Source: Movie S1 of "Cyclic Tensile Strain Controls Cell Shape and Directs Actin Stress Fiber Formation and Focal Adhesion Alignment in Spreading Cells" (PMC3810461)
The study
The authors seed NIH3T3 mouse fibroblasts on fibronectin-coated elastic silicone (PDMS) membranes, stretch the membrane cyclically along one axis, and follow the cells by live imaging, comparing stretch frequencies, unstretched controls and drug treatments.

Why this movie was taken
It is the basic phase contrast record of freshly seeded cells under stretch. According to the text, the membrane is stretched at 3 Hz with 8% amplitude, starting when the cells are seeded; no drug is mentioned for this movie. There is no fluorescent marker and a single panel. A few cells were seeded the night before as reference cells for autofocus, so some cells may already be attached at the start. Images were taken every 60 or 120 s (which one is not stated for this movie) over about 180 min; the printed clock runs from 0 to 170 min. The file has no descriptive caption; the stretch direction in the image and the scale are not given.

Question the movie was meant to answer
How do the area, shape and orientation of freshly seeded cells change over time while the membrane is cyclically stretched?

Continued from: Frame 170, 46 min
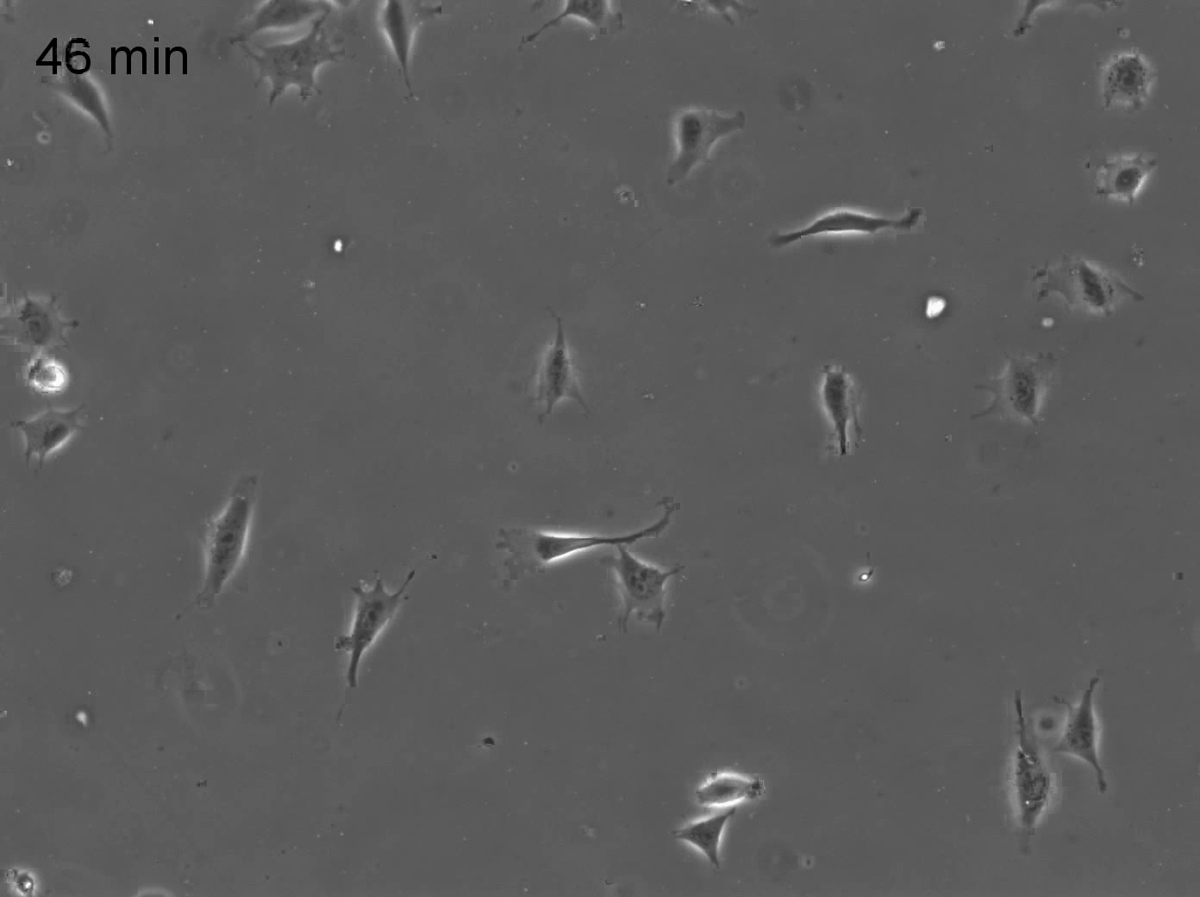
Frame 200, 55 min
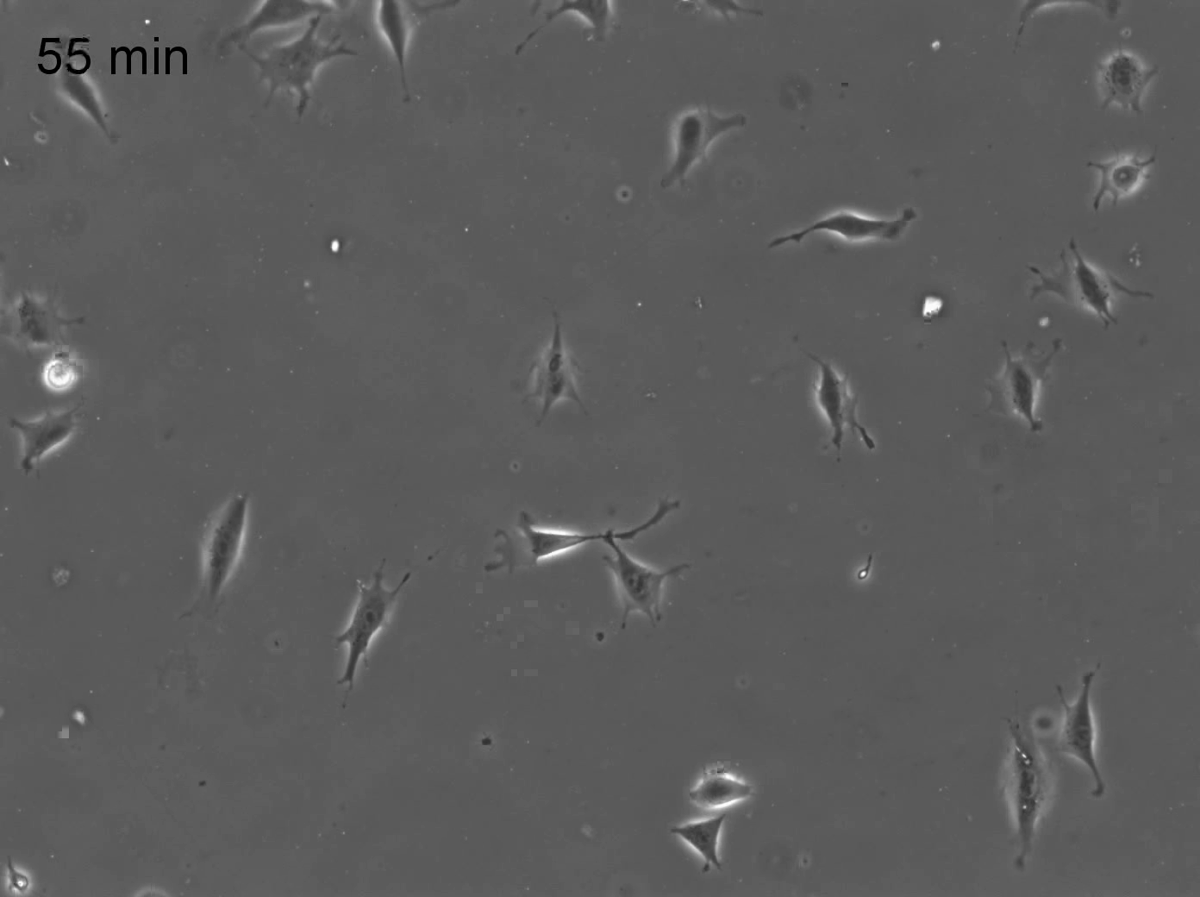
The fibroblasts are trading broad margins for fewer, narrower arms, consistent with myosin II drawing in edges between adhesions that hold. The right-hand cell shows this best: its diffuse rim withdrew as it gained a dark lower tip and two upper points around a slimmer body. The newcomer below the topmost right-hand arrival has become a star with longer arms, while the far-right cell went from two main ends to several, so poles are still being added as well as lost.

The cell right of centre grew a thin upper process while its single tail gave way to a slanted side leg, so that tail was also transient. The large lower-right cell shortened its upper process and lengthened its lower tail.

The left-hand reference cells trimmed a blunt end and a side lobe; the central one's lamella receded to a hooked remnant. The trio's middle cell is bright and round again, so its dulling was not lasting attachment. The bias toward standing across the stretch axis has strengthened since 46 min as slimmer bodies replace broad ones, but the right upper-middle and central reference cells still lie along that axis and have not turned.

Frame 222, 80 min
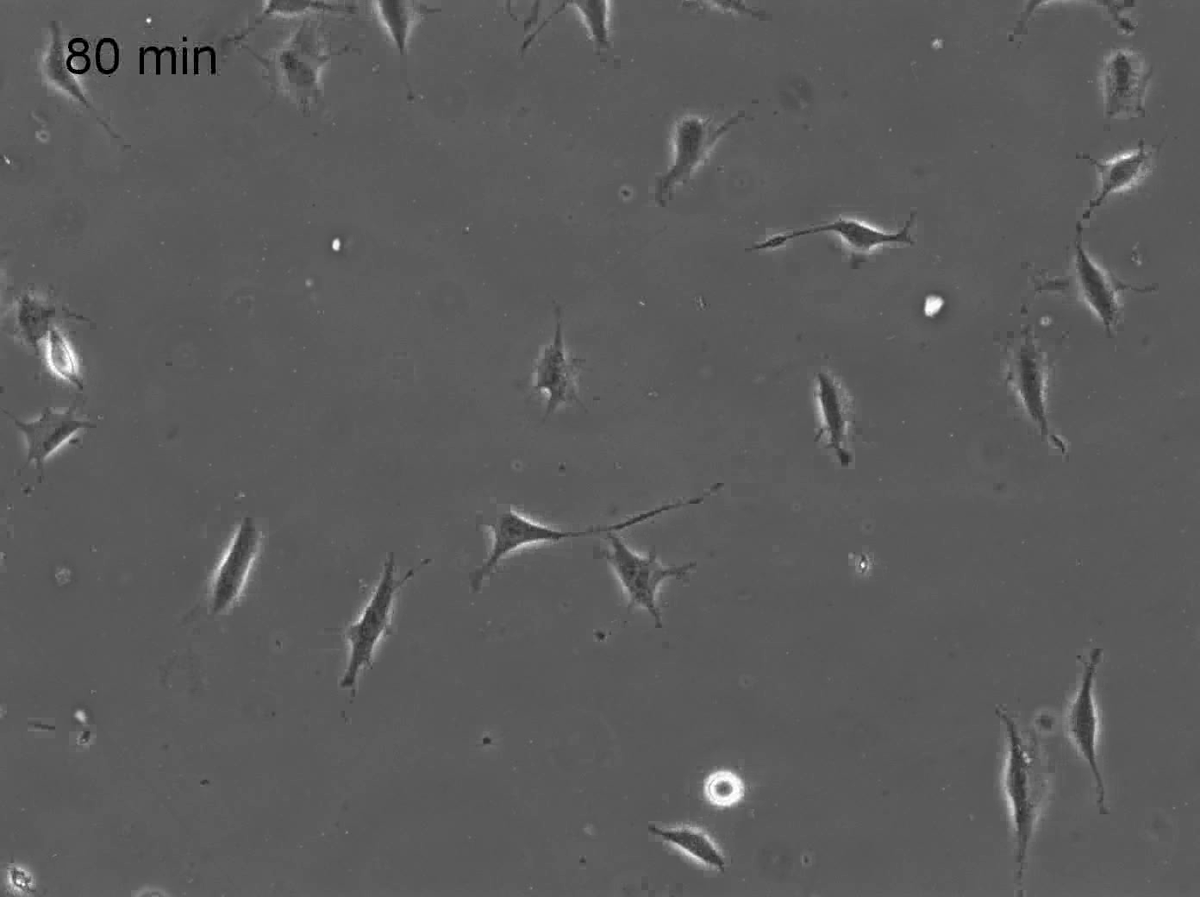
The fibroblasts are consolidating into slimmer spindles, probably as myosin II pulls in side arms whose adhesions fail while opposite poles persist. The cell right of centre lost its side leg and upper process within minutes and became a compact rod with one lower foot. The right-hand cell drew its body into a long lower tail, and the lower-right pair lengthened almost in parallel. One left-hand reference cell shed its tail, briefly broadened, then narrowed along nearly its former axis.

Adhesion can still be gained or lost. The trio's middle cell has finally elongated beside its neighbour. The upper cell of the bottom pair, still flattened and lobed at 65 min, rounded in place between 70 and 75 min and stayed a smooth bright sphere. The same cell can be followed throughout, so a drifting replacement is excluded; mitotic rounding is likely, though simple loss of adhesion is possible. Its lower partner lost their shared contact and collapsed from a triangle into a spindle.

Most newcomers now stand across the stretch axis, as expected if stretch biases which poles survive, though this does not prove it. The central reference and right upper-middle cells remain along that axis, each extending a long thin process, so alignment is incomplete.

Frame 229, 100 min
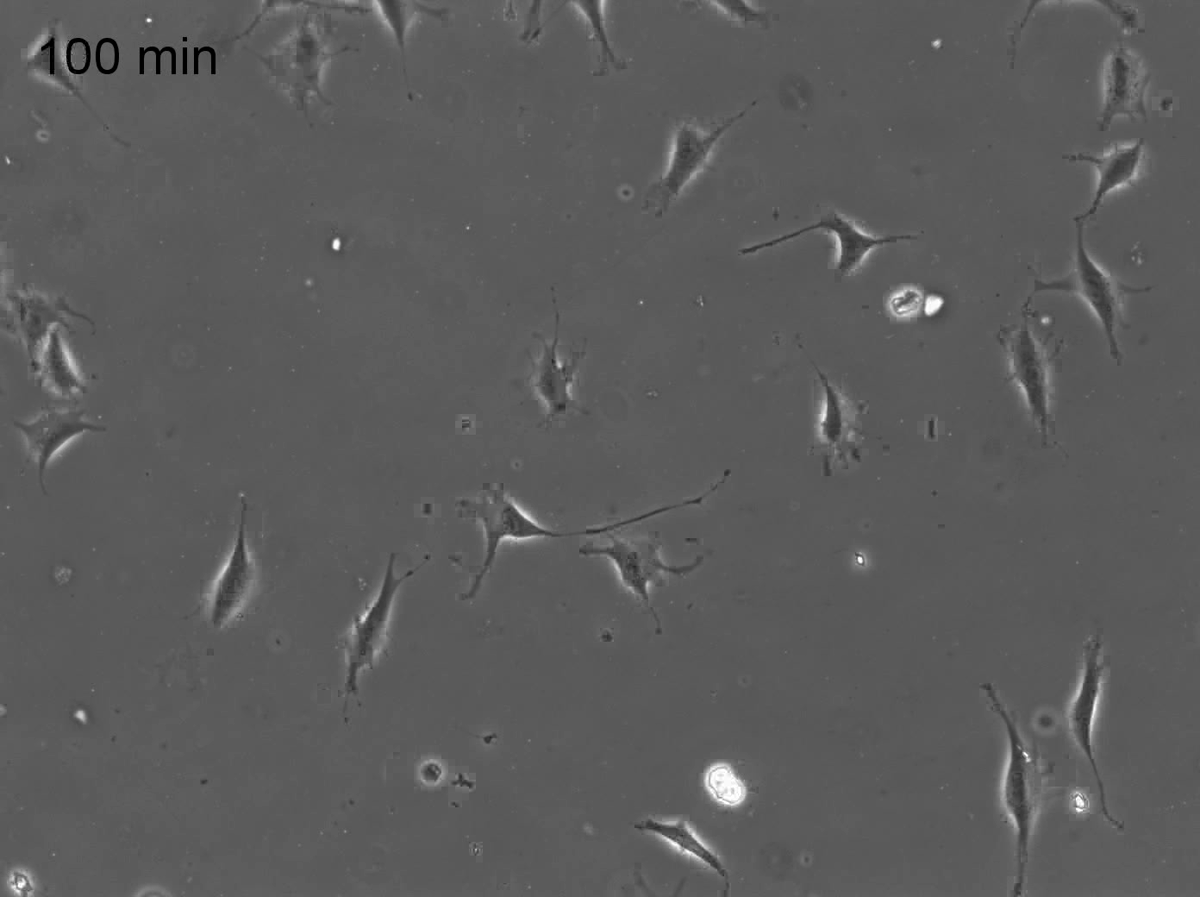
The established spindles mostly keep their axes while their ends are rebuilt, so polarity now looks more stable than individual protrusions. The blunt left-hand reference cell grew a tapered upper tip, the lower-right pair extended further along nearly parallel axes, and the right-hand cell lost its dark lower foot, leaving a thin strand that suggests failing adhesion. The cell right of centre regained a thin upper process while its compact foot broke into a ragged fringe.

The trio's middle cell lost its brightness, supporting lasting attachment and flattening at last.

The rounded upper cell of the bottom pair stayed in place through 95 min, then became two-lobed with internal outlines by 100 min. This favours mitosis entering cytokinesis over simple detachment, though blebbing or a second cell landing remains possible.

The bias across the stretch axis grew little after about 85 min, so the field-wide response has largely levelled off. Cells lying along that axis still resist: the right upper-middle one turned a small bump into a third leg, and the central reference cell broadened opposite its persistent long process.

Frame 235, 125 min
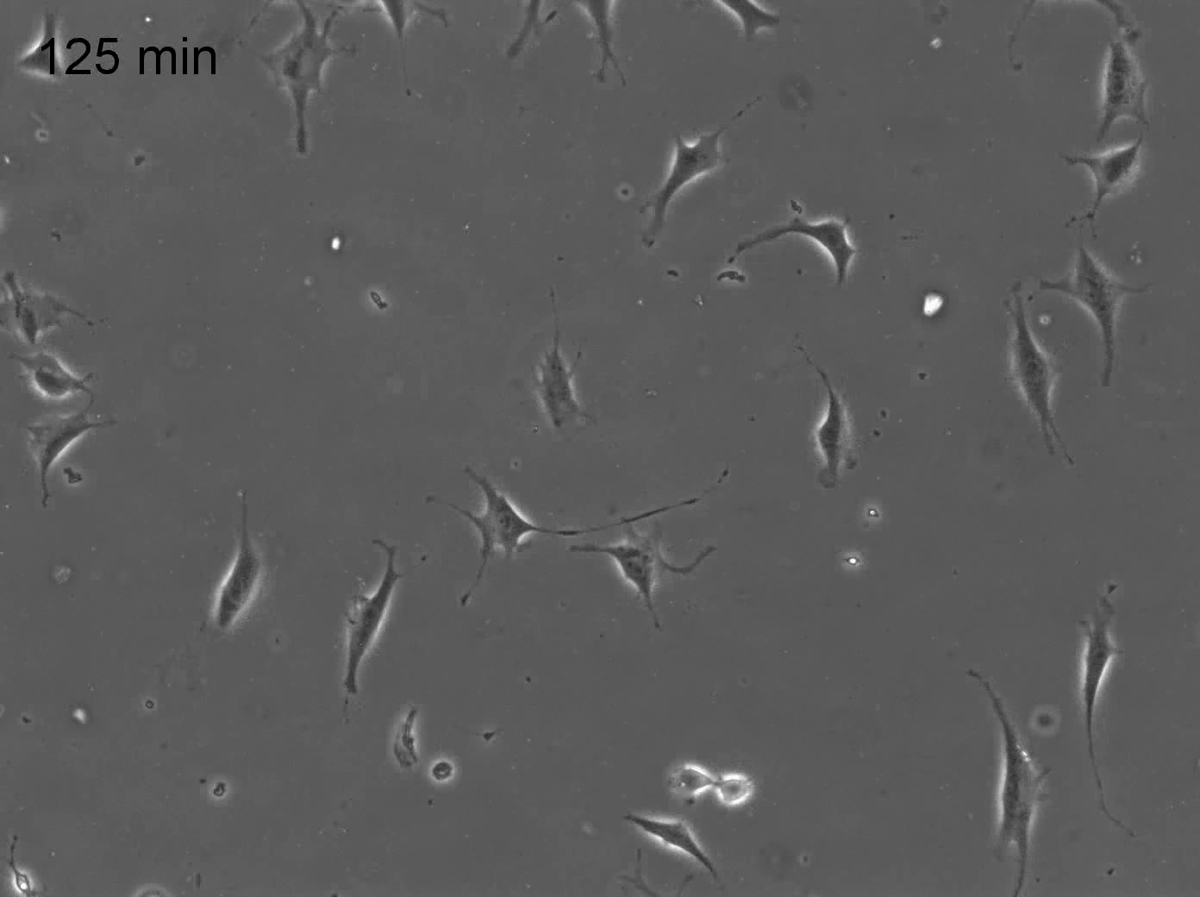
One newcomer has divided, so its rounding at 70–75 min was mitotic rather than simple loss of adhesion. The two-lobed cell of the bottom pair became two touching daughters by 105 min, which tapered toward each other and now remain joined by a thin bridge, presumably left after the actomyosin ring closed. They are drawing apart roughly along the stretch axis, the direction in which the mother lay before rounding. Their darker centres suggest renewed flattening, so stretch did not prevent division.

Elsewhere, ragged margins give way to smoother spindles. The cell right of centre gathered its lower fringe into one foot, the right-hand cell rebuilt a forked tail where its strand had looked weak, and the left upper-middle cell narrowed its broad foot. The right upper-middle cell retracted one of its arms along the stretch axis, probably after adhesion release, and now bends between its remaining long arm and the newer leg. This partial redirection came from exchanging poles. The central reference cell keeps its process along the stretch axis, and the left trio's middle cell has turned more toward that axis, so alignment is still incomplete.

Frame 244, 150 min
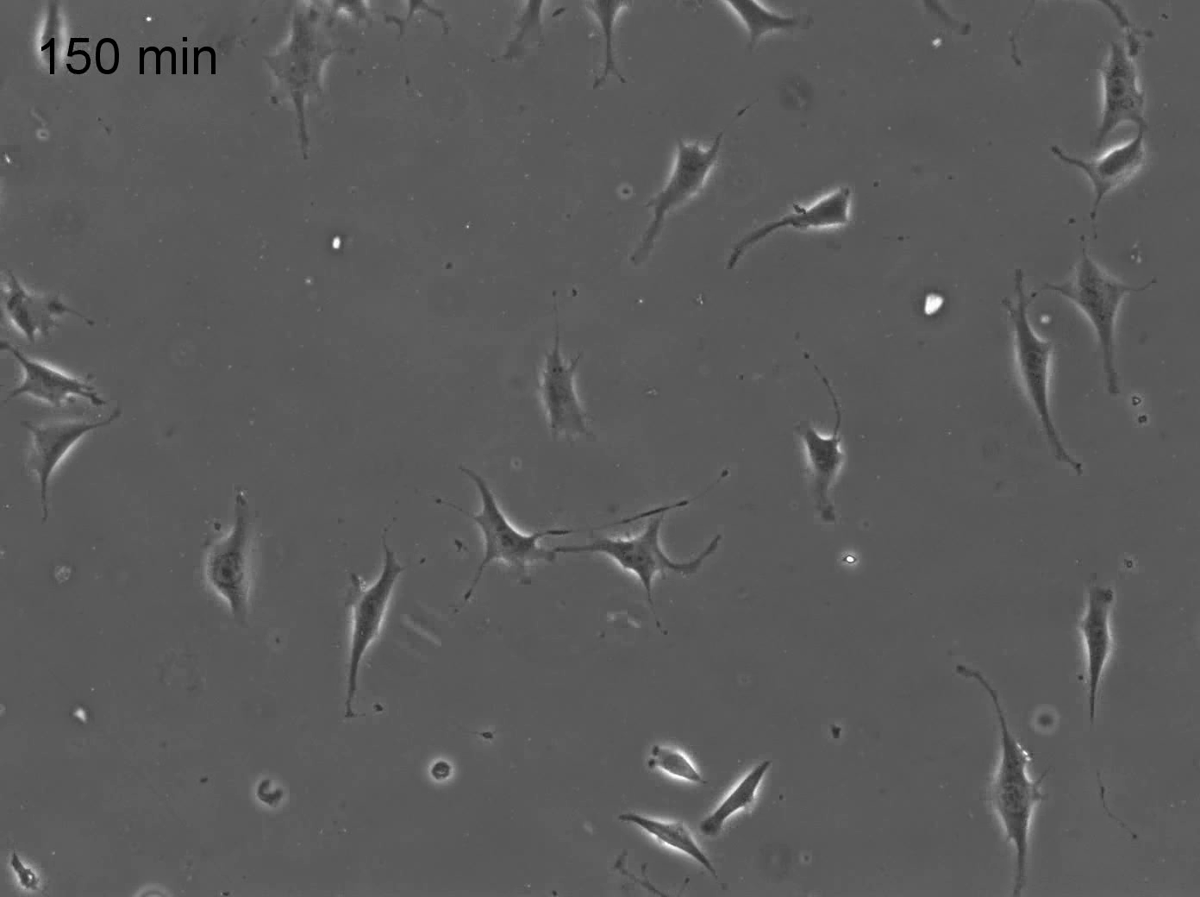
The two daughters have separated and are respreading on their own, so cell division feeds fresh, unaligned cells into the population. Their bridge was gone by 130 min, and both tapered. One is now a thin dark spindle; its sister stays brighter and shorter, probably less flattened. Their axes lie nearly crosswise to each other and both run obliquely to the stretch axis, so shared stretch has not yet given them a common direction.

Elsewhere adhesion release dominates. The slimmer lower-right cell's tail thinned, then shortened, leaving a detached strand near its old tip, consistent with contraction overcoming a lasting adhesion. The right-hand cell merged its forked tail into one foot. The cell right of centre gained a side lobe as its upper process thinned.

The right upper-middle cell lost its newer leg and straightened at about 30° to the stretch axis. It had lain within about 15° of that axis until 135 min, so it kept part of its redirection after the bend itself was lost. The trio's middle cell lengthened obliquely, and the central reference cell keeps its process along the stretch axis, now touching or overlapping its neighbour's extended arm. Alignment remains incomplete.

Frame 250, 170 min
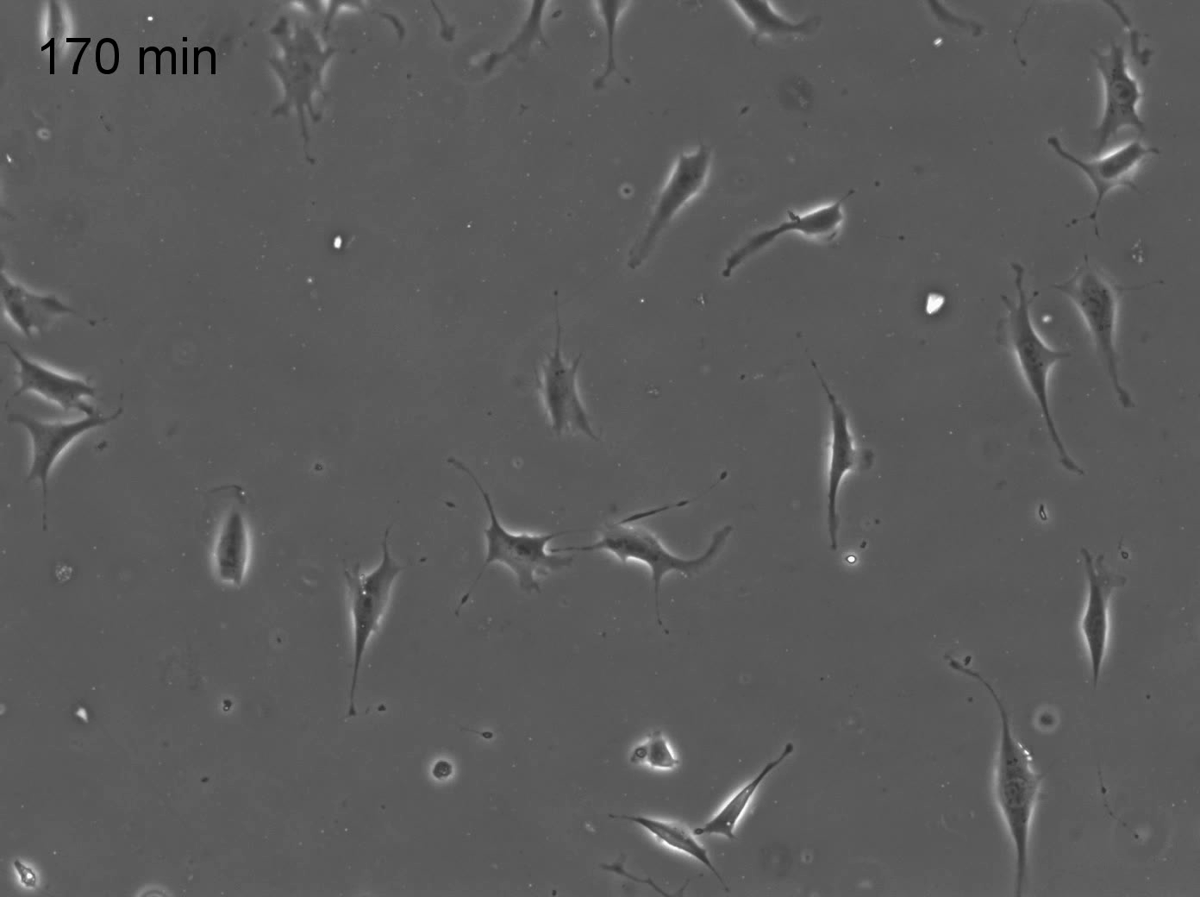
By the end of the record, the fibroblasts are still refining their poles by losing some adhesions and extending others. The cell right of centre shows the clearest gain: it drew its compact body into its weak-looking upper process while lengthening its lower tail, becoming a slender spindle across the stretch axis between about 160 and 170 min. The blunter left-hand reference cell contracted instead. It pulled away from its upper tip and left a curved remnant, probably because myosin tension outlasted adhesion there; its shorter body now stands almost perpendicular to stretch.

The darker daughter has lengthened and now touches the spindle below, while its brighter sister is more compact and lobed, so respreading differs even between siblings. The right upper-middle cell narrowed its broad end but held its axis at about 30° to the stretch. The central reference cell's long process now looks interrupted near the body, possibly severed.

Most well-isolated cells stand across the stretch axis, the direction expected from stretch avoidance, yet the central pair, the daughters and a few others lie along or oblique to it. Alignment after 170 min is therefore partial. Without an unstretched control in the same view, this movie alone cannot prove that stretch caused it.

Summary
Fibroblasts settling on fibronectin must turn weak first contacts into load-bearing adhesions. In other work, integrins anchor, actin polymerization pushes the edge, and myosin II pulls on adhesions; here these mechanisms are inferred from shape. At 0 min the newcomers were spheres, some still sinking, beside three already spread cells. By 4–10 min the early adherers had thinned and formed transient fringes or points. From 10 to 37 min uneven edges became discrete poles, and flanks between them hollowed, probably through contraction between adhesions. By 46–80 min many cells were bipolar and increasingly stood across the stretch axis, while late arrivals and the left trio's middle cell followed their own schedules. Thereafter cells mostly kept an axis while rebuilding its ends; some tails failed and left remnants. One newcomer rounded at 70–75 min and divided from about 100 min; its daughters had separated by 130 min and were respreading at 150 min. At 170 min most cells were elongated, but some still lay along or oblique to the stretch axis.

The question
Shape is clear: spheres (0 min) became dulled, irregular cells (10 min), then multipolar or spindle-shaped cells (55–170 min); in about eight tracked newcomers the median length-to-width ratio rose from about 1.3 at 10 min to 2.6 at 80 min and about 3 at 170 min. Their median outlined area roughly doubled between 10 and 80 min, then changed little, so late slimming and extension roughly offset each other; halos and missed thin processes limit the absolute values. Orientation can be judged because the title card names the x axis as the stretch axis. Field-wide edge alignment showed no preference until about 33 min, a bias perpendicular to stretch from about 37–46 min, and a plateau at about 85–130 min, with a slight dip afterwards, when the daughters were respreading obliquely. Perpendicular avoidance matches other fibroblasts under cyclic stretch [PMC3241701]. In the study's other movies, one stretched cell built actin fibres across the stretch axis while one unstretched cell developed no such order along the corresponding image direction. That supports a stretch effect, but with single cells and no unstretched phase contrast field it does not prove it here.

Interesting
First, cells often changed direction by adding and losing poles: the spindle-shaped reference cell swung from about 40° to 70° from the stretch axis after planting a new foot, and the right upper-middle cell left that axis only late. Stretch might therefore bias which adhesions survive. I am fairly confident of the pattern, but the stretch link is a guess. Tracking labelled paxillin and actin with and without stretch, comparing adhesion lifetime by angle, would test it.

Second, one cell divided during stretching, roughly along the stretch axis, and its daughters respread along nearly crosswise, oblique axes. Division may reset orientation and supply unaligned cells. The division is clear; its effect on alignment rests on one case. Tracking many mother–daughter axes under both conditions would test it.

Third, flattening and polarization could separate: the large lower-right cell had thinned by 4 min but stayed compact until about 42–46 min, while neighbours polarized earlier. Differences in contractility or cell cycle could explain this. The delay is clear, the cause unknown. FUCCI reporters with traction measurements, plus graded myosin inhibition, could distinguish them.

